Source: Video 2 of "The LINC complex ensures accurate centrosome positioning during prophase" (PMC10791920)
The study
The authors film human cell lines on fibronectin micropatterns as they go from G2 into mitosis, and reconstruct centrosomes, nucleus and cell membrane in 3D, to ask what controls where the centrosomes sit relative to the nucleus.

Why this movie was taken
It is part of the basic comparison of untransformed and cancer cell lines. It shows an untreated U2-OS cell (chromosomally unstable, from osteosarcoma) on a fibronectin line 10 µm wide, used to standardise cell shape. Histone H2B-GFP (magenta) marks chromatin; tubulin-RFP (grey) marks microtubules and is used to follow the centrosomes. Spinning-disc confocal, 17 planes 0.5 µm apart. The large panel is the projection from above; the strips at the right and bottom are lateral projections. One frame every 20 s; clock in min:sec, from -28:00 to 09:40, with zero set at nuclear envelope permeabilization. Scale bar 10 µm.

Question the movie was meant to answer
In this cell line, how do cell shape, the nucleus and the two centrosomes change around mitotic entry, and how are they arranged relative to each other at time zero?

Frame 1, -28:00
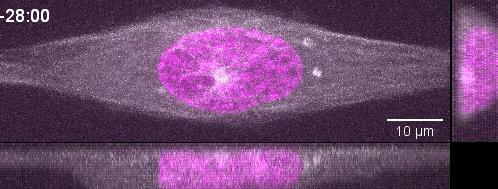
This U2-OS cell is preparing for mitosis while still adhering along its fibronectin line. Its centrosomes, already duplicated by G2, nucleate microtubules. Around entry, known work shows that Eg5 (kinesin-5) pushes them apart, nuclear-envelope dynein ties them to the nucleus, and loss of adhesion plus cortical actomyosin tension rounds the cell. Chromosomes condense meanwhile, and envelope permeabilization then lets microtubules reach kinetochores. The experiment asks whether the cell coordinates these processes, and where the centrosomes sit relative to the nucleus when the envelope opens.

At 28 minutes before that event, the cell is still spread, tapering into long arms along the line, and its nucleus, about 26 by 16 µm, is stretched along the same axis. H2B-GFP is mottled with darker patches, probably nucleoli, and no separate condensed chromosomes are resolved, which fits late G2 or very early prophase. Tubulin-RFP fills the cytoplasm with a fine, interphase-like array. A diffuse, star-like tubulin focus overlaps the nucleus in projection and is probably a centrosome with its aster, lying against one nuclear face. Two compact puncta sit just beyond one nuclear end; one may be the partner centrosome, but tubulin aggregates are possible, so the pair needs confirming by tracking.

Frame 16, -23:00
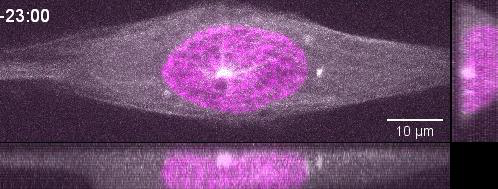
The cell is probably maturing its centrosomes: in G2 and prophase, Plk1-driven recruitment of pericentriolar material and γ-tubulin is known to raise microtubule nucleation. Over these five minutes the diffuse tubulin focus against the nucleus becomes brighter and tighter, although part of that gain could be movement of the two centrosomes toward each other or into a shared focal plane. Its microtubule rays keep changing direction, which fits rapid turnover of the aster. The lateral views place it on one flat face of the nucleus, probably the substrate-facing side, since the thin arms extend at that level.

The compact puncta beyond the nuclear end stay nearly fixed and show no resolved aster, so they now look more like tubulin aggregates than the partner centrosome I suggested earlier. Both centrosomes may still lie unseparated within the roughly 3 µm focus.

The nucleus keeps its elongated shape, dark probable nucleoli persist, and the cell remains spread, so neither clear chromosome condensation nor rounding accompanies this change yet.

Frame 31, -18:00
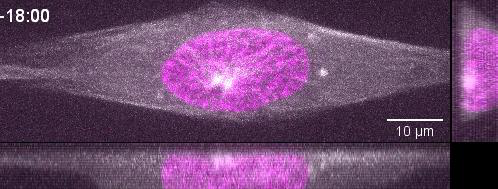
The duplicated centrosomes are probably beginning to separate. The compact tubulin focus on the nuclear face first lengthens, roughly along the nuclear long axis, and from about -20:40 two tubulin peaks about 1.5 µm apart can be told apart; by -18:00 they are clear lobes about 2 µm apart with rays fanning around them. This supports the earlier idea that both centrosomes lay within that focus. In other cells, Nek2A dissolves the rootletin/C-Nap1 linker, then Eg5 slides antiparallel microtubules to drive the pair apart; neither step is reported directly here. Splitting is slow and tentative, so a rotating pair or a bright microtubule bundle could still mimic part of it.

In the lateral views, the pair stays on the same flat nuclear face, as expected if dynein anchors it to the envelope. The puncta beyond the nuclear end still lack asters, strengthening the case against a centrosome there.

The streaks now seen over the nucleus are mostly microtubules of the aster; H2B-GFP itself is no grainier than at the start, so condensation is not yet detectable. The cell remains spread and the nucleus elongated, so the first split precedes both chromosome condensation and obvious rounding.

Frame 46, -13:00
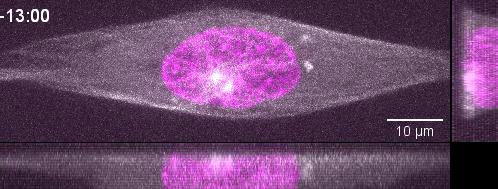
The two centrosomes now look like a real pair, and only at the end of this interval do they start to part. Two tubulin lobes about 2 µm apart are clear at -17:20, draw in to about 1.7 µm and nearly fuse between -15:20 and -14:20, then open again to almost 3 µm by -13:00, with their axis tilted more across the nucleus (about 30° to 45°). The pair probably jostles and rotates while still loosely coupled, with outward sliding (Eg5 in other cells) balanced by inward forces or residual linkage. Overlapping asters in projection could exaggerate the near-fusion.

The shared aster stays on the same nuclear face, and its strong rays swing toward different parts of the nucleus within a minute or two, consistent with dynamic microtubules. The aster-free puncta drift inward with the nearby nuclear end.

H2B-GFP becomes slightly coarser from about -14:40, probably the first condensation, while the nucleus shortens by only 1–2 µm. One arm narrows and the other looks deeper from the side, and the cell's outline begins to shrink slightly, perhaps the first hint of retraction, but the cell has not rounded.

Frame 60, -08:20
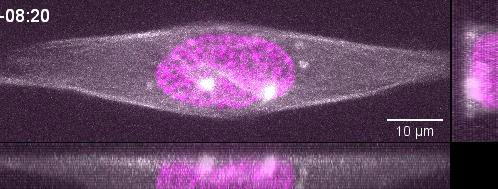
The cell has released its centrosome pair, and the two now separate decisively along the nuclear surface. Their spacing grows from about 3 µm to 5 µm by -11:20, slows until -10:00 (6 µm), then reaches about 11 µm at roughly 3 µm/min. One centrosome moves only about 1 µm relative to the nucleus while its partner travels about 8 µm toward one nuclear end, turning the pair's axis close to the nuclear long axis. Eg5 sliding is the likely driver; the one-sided motion suggests unequal anchoring or an added pull, perhaps from nuclear-envelope or cortical dynein. In other U2-OS cells too, one centrosome moves farther, without a clear link to its age (PMC7262599). A microtubule bundle from the moving centrosome crosses the nuclear face beside its partner; whether it transmits force is unclear.

Both centrosomes remain on the same flat nuclear face and grow brighter and more compact, consistent with maturation. The puncta stay aster-free, so they are very unlikely to be centrosomes.

H2B-GFP becomes more granular, supporting prophase condensation. The cell body narrows by about 3 µm, to 18 µm, and its outline loses roughly a tenth of its area, so an early retraction accompanies separation, although the cell stays long and far from round.

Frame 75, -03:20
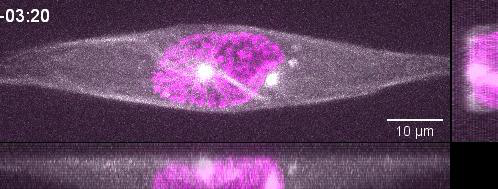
The centrosomes reach their widest spacing six minutes before envelope permeabilization and then draw closer again. Their projected separation rises from about 11 µm to 15 µm at -06:00, as one rounds the nuclear end, then falls to about 12 µm by -03:20. That centrosome also sinks roughly 2–3 µm toward the opposite nuclear face, so they no longer share one flat face. This descent explains only a little of the shortening, which suggests that inward forces or nuclear deformation now outweigh Eg5-like sliding. In other U2-OS cells, forces needing microtubules, actin and envelope-bound dynein oppose Eg5 and can bring separated centrosomes back under the nucleus (PMC7262599); none of these is imaged here.

The other centrosome shifts toward the middle of its nuclear face. Chromatin is indented beneath it, and the nuclear end flattens beside its partner, probably from dynein pulling or microtubule pushing. The strong bundle fades, then reappears running from the central centrosome past its partner, so it is unlikely to be a simple strut between them.

H2B-GFP coarsens further, consistent with advancing prophase condensation. The cell remains elongated, so the centrosomes are repositioning without obvious rounding.

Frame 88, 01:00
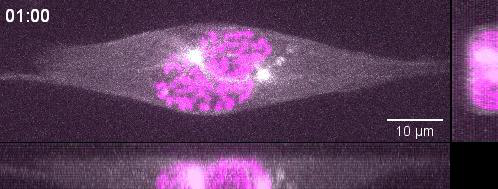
The nuclear envelope opens, and the cytoplasmic microtubule array collapses with it. In the first minute after time zero, tubulin-RFP floods the chromatin region, from about two thirds to four fifths of the surrounding level, and the bright interphase microtubules lining the cell edge disappear. In HeLa cells, nuclear opening dilutes free tubulin and so destroys the remaining interphase microtubules (PMC5778756); the same probably happens here. Both asters dim slightly toward time zero.

The centrosomes are well separated, 12–13 µm apart. By -01:20 the central one has moved about 4 µm to a nuclear margin, then sinks 1–1.5 µm deeper, while its partner stays at the nuclear end. A deepening groove divides the chromatin into two lobes. At time zero the centrosome axis lies about 15° from the cell's long axis but roughly 35° from the chromatin's long axis. Dynein pulling or microtubule pressure probably shapes the groove.

The earlier bundle swings aside and fades; a curved one links the centrosomes from about -01:00, perhaps an early antiparallel array.

H2B-GFP resolves into thick chromosome segments, and the chromatin edge is scalloped by 01:00. The body is still about 17 µm wide, but the outline has slowly lost a quarter of its area since -13:00, and both arms now start to thin rapidly.

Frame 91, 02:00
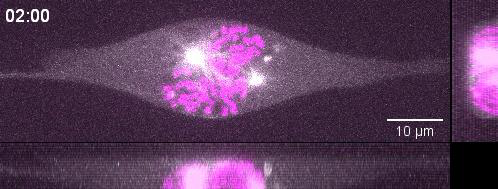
The cell has entered prometaphase and is starting to convert its two asters into a spindle. With the envelope open, microtubules can reach the chromosomes directly. The aster on the nuclear margin recovers from its dip at envelope opening and broadens strongly from 01:00, fitting the known mitotic rise in γ-tubulin-dependent nucleation and the tubulin released from the lost interphase array. Its partner lies so close to the far limit of the imaged depth that its growth cannot be compared. The curved bundle persists in the groove until 01:40, then becomes more diffuse by 02:00 as tubulin spreads among the chromosomes. This favours an early spindle array, but overlapping asters remain possible.

The centrosome spacing shortens from about 12 to 11 µm, mostly because the partner at the chromatin end moves inward. The chromatin mass also shortens by about 2 µm along the cell and separates into clearer rod-like chromosomes, still in two lobes with no metaphase plate. Microtubule capture and residual actomyosin contraction around the former nucleus could both gather it.

Rounding is now fast: both arms collapse, the part of the body wider than 8 µm shortens from about 48 to 39 µm in one minute, and the body widens by about 1.5 µm.

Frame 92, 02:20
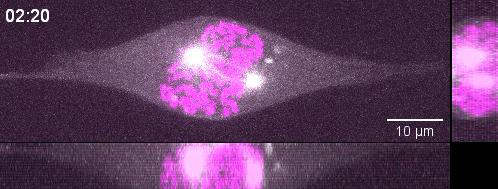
The cell remains in early prometaphase, and its spindle poles have barely moved in 20 s: the centrosomes stay about 11 µm apart, on the same oblique axis between the two chromatin lobes. This pause could mean that outward sliding and inward pulling are briefly balanced, though one frame interval cannot show it. Microtubules still fan from the marginal centrosome between the lobes toward its partner, consistent with an early spindle, and the chromosomes form no plate.

The abrupt filling of both lateral views by chromatin is almost certainly a refocus of about 3 µm, so the fuller chromatin lobes, brighter partner aster and slightly wider body should not be read as sudden growth. The new depth brings the partner centrosome fully into view and shows it about 2 µm farther from the substrate than the marginal one, so the spindle axis starts out tilted in depth. It also shows the body domed above its sloping arms, indicating that rounding is partly vertical and was underestimated from above.

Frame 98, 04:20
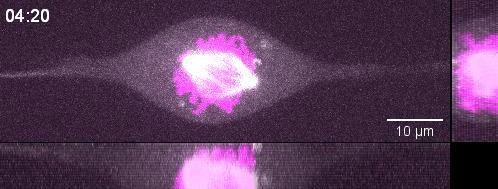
The cell has built a bipolar spindle and is drawing its two chromatin lobes around it, moving from early to mid-prometaphase. Fine tubulin strands join the asters by 03:00, then quickly become a bundled, lens-shaped array between 03:20 and 04:00. The early bundle therefore now looks more like a spindle precursor than mere aster overlap. Bundling probably reflects kinetochore capture and antiparallel crosslinking, with chromatin-driven and augmin-dependent nucleation adding microtubules.

The pole spacing dips from about 11 to 9.5 µm at 03:40, just as the strands bundle, then begins to lengthen again by about half a micrometre, so the pause at 02:20 was brief. Inward pulling may dominate first, before Eg5-like sliding in the bundled array starts to push the poles out.

The chromatin shrinks from about 20 to 15 µm in its longest dimension and surrounds the spindle, with arms splayed outward. This resembles the prometaphase ring known from other cells, in which chromokinesins push arms outward; no metaphase plate has formed.

The flanks draw in and the arms thin while the body's width hardly changes, so rounding continues alongside spindle assembly.

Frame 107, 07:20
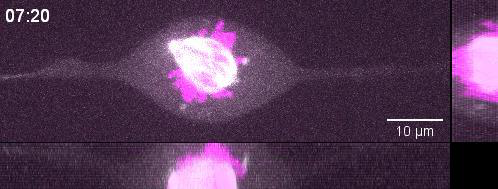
The chromosomes are gathering toward the spindle equator, a step from mid- toward late prometaphase. Chromatin that surrounded the spindle at 04:20 thins beside its poles and collects into two masses on opposite flanks; by 07:20 a line joining them lies roughly perpendicular to the spindle axis. In the side view the chromatin on the substrate side of the spindle also narrows, from about 11 to 8 µm, into a column over its middle. This is probably a broad, forming plate seen edge-on, its centre hidden by saturated tubulin. Kinetochore-microtubule pulling and chromokinesins such as Kid usually drive this congression. Some chromosomes still protrude, so alignment looks incomplete, and there is no anaphase.

Thick bundles, probably kinetochore fibres, become distinct. The spindle lengthens by almost 1 µm until about 05:20, then tips roughly 10–15° farther from the line by about 06:40 and shifts roughly 3 µm, partly toward one arm. Cortical dynein pulling on astral microtubules is a plausible cause. One pole stays pointed; the other blunts after about 06:00, perhaps by tilting in depth or beyond the stack, so later pole spacing and angle are unreliable.

The cell body shortens by about 5 µm without widening: rounding continues, but thin arms remain.

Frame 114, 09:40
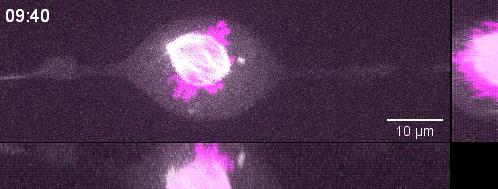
The cell is still aligning its chromosomes and has not entered anaphase by the end of the movie. H2B-GFP collects more tightly into two masses flanking the spindle, and from the side the chromatin narrows further over the spindle's middle, consistent with late prometaphase. A small piece of chromatin lies beside the pointed pole from about 08:00 to 08:40 and is gone by 09:00, perhaps a polar chromosome moving toward the plate or out of view. Another stays beside the blunt pole to the end, so some chromosomes may be unaligned, which would keep the spindle checkpoint active.

The pointed pole hardly moves while the blunt end draws in by about 2 µm, leaving a shorter, barrel-like spindle whose axis swings back toward the line by about 10°. Kinetochore-fibre tension could shorten it, but further tilt, with part of the spindle beyond the stack, could mimic both changes. The compact punctum about 2 µm beyond the blunt end has no aster; it is probably an aggregate, though a detached centrosome cannot be excluded.

Rounding continues, more slowly than just after envelope opening: the body shortens by about 4 µm, mostly on one side, and the arms fade to thin tethers, one with a distinct swelling. Thus most centrosome separation preceded envelope opening, whereas the fastest rounding followed it.

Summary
This U2-OS cell separates its centrosomes along the nuclear surface before it dismantles the nucleus, and does its fastest rounding afterward. From -28:00 the pair lies as one weak microtubule focus on a flat nuclear face. It splits tentatively by -18:00 and is only about 3 µm apart at -13:00. The centrosomes then separate to 11 µm by -08:20 and 15 µm by -06:00, before closing to about 12 µm. Eg5 sliding, opposed by dynein and by microtubule- and actin-dependent forces, is the probable mechanism, but no motor was imaged. Chromatin condenses gradually from about -14:40, and a groove divides the nucleus into two lobes. As the envelope opens at 00:00, tubulin enters the chromatin region and the interphase microtubules at the cell edge vanish within about a minute. The asters then strengthen, and linking microtubules become a bundled bipolar spindle between 03:20 and 04:00. The spindle tips by 10–15° around 06:40 while chromosomes gather toward its equator. By 09:40 the body has shortened and the arms are thin tethers, but alignment looks incomplete and anaphase has not begun.

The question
The movie answers it partly. At time zero, the centrosomes are about 13 µm apart on different sides of the nucleus, one in the groove at a margin and one at an end, roughly 135° apart around its centre. Their axis lies about 15° from the cell's long axis and 35° from the nuclear long axis, so they sit neither on its long nor its short axis. The RPE-1 cell on the same pattern, in the companion movie, has them nearly perpendicular to the nuclear long axis, the short-axis position described for other cells (PMC8014196). The U2-OS cell is still elongated then, but not unchanged: from -13:00 its body narrows from about 21 to 17 µm and its outline loses a quarter of its area. The arms collapse rapidly from about 00:40, and rounding continues to 09:40. The nucleus shortens from 26 to 23 µm by time zero and becomes bilobed. Slow retraction therefore accompanies separation, and fast rounding follows envelope opening. Angles are projected, the stack misses part of the cell's depth, refocusing at 02:20 distorts lateral comparisons, and one cell cannot represent the line or show causation.

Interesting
1. One centrosome does most of the travelling from -13:00 to -08:20. The motion is fairly certain; its cause is not. Other U2-OS cells also show unequal movement, with no clear link to centrosome age (PMC7262599), so unequal dynein anchoring or cell geometry are better candidates. Track centrosomes in 3D in many cells, and perturb nuclear-envelope dynein through BICD2 or NudE/NudEL.

2. The nucleus is grooved between the centrosomes before and during envelope opening (01:00). Microtubule pressure or dynein pulling may fold the envelope and shape the later two-lobed chromosome arrangement. The groove is clear, its origin moderately uncertain. Image lamin alongside centrosomes, and add nocodazole or inhibit dynein late in prophase.

3. One aster-free tubulin punctum can be followed from beside the nucleus at -28:00 to beyond the blunt spindle end at 09:40. The RPE-1 cell in the companion movie also carries an aster-free punctum while its two centrosomes flank the nucleus, so tubulin-RFP aggregates are likelier than an extra centrosome; inactive centrioles remain possible. Stain for centrin, pericentrin and γ-tubulin in the same cell, and compare cells lacking tubulin-RFP.

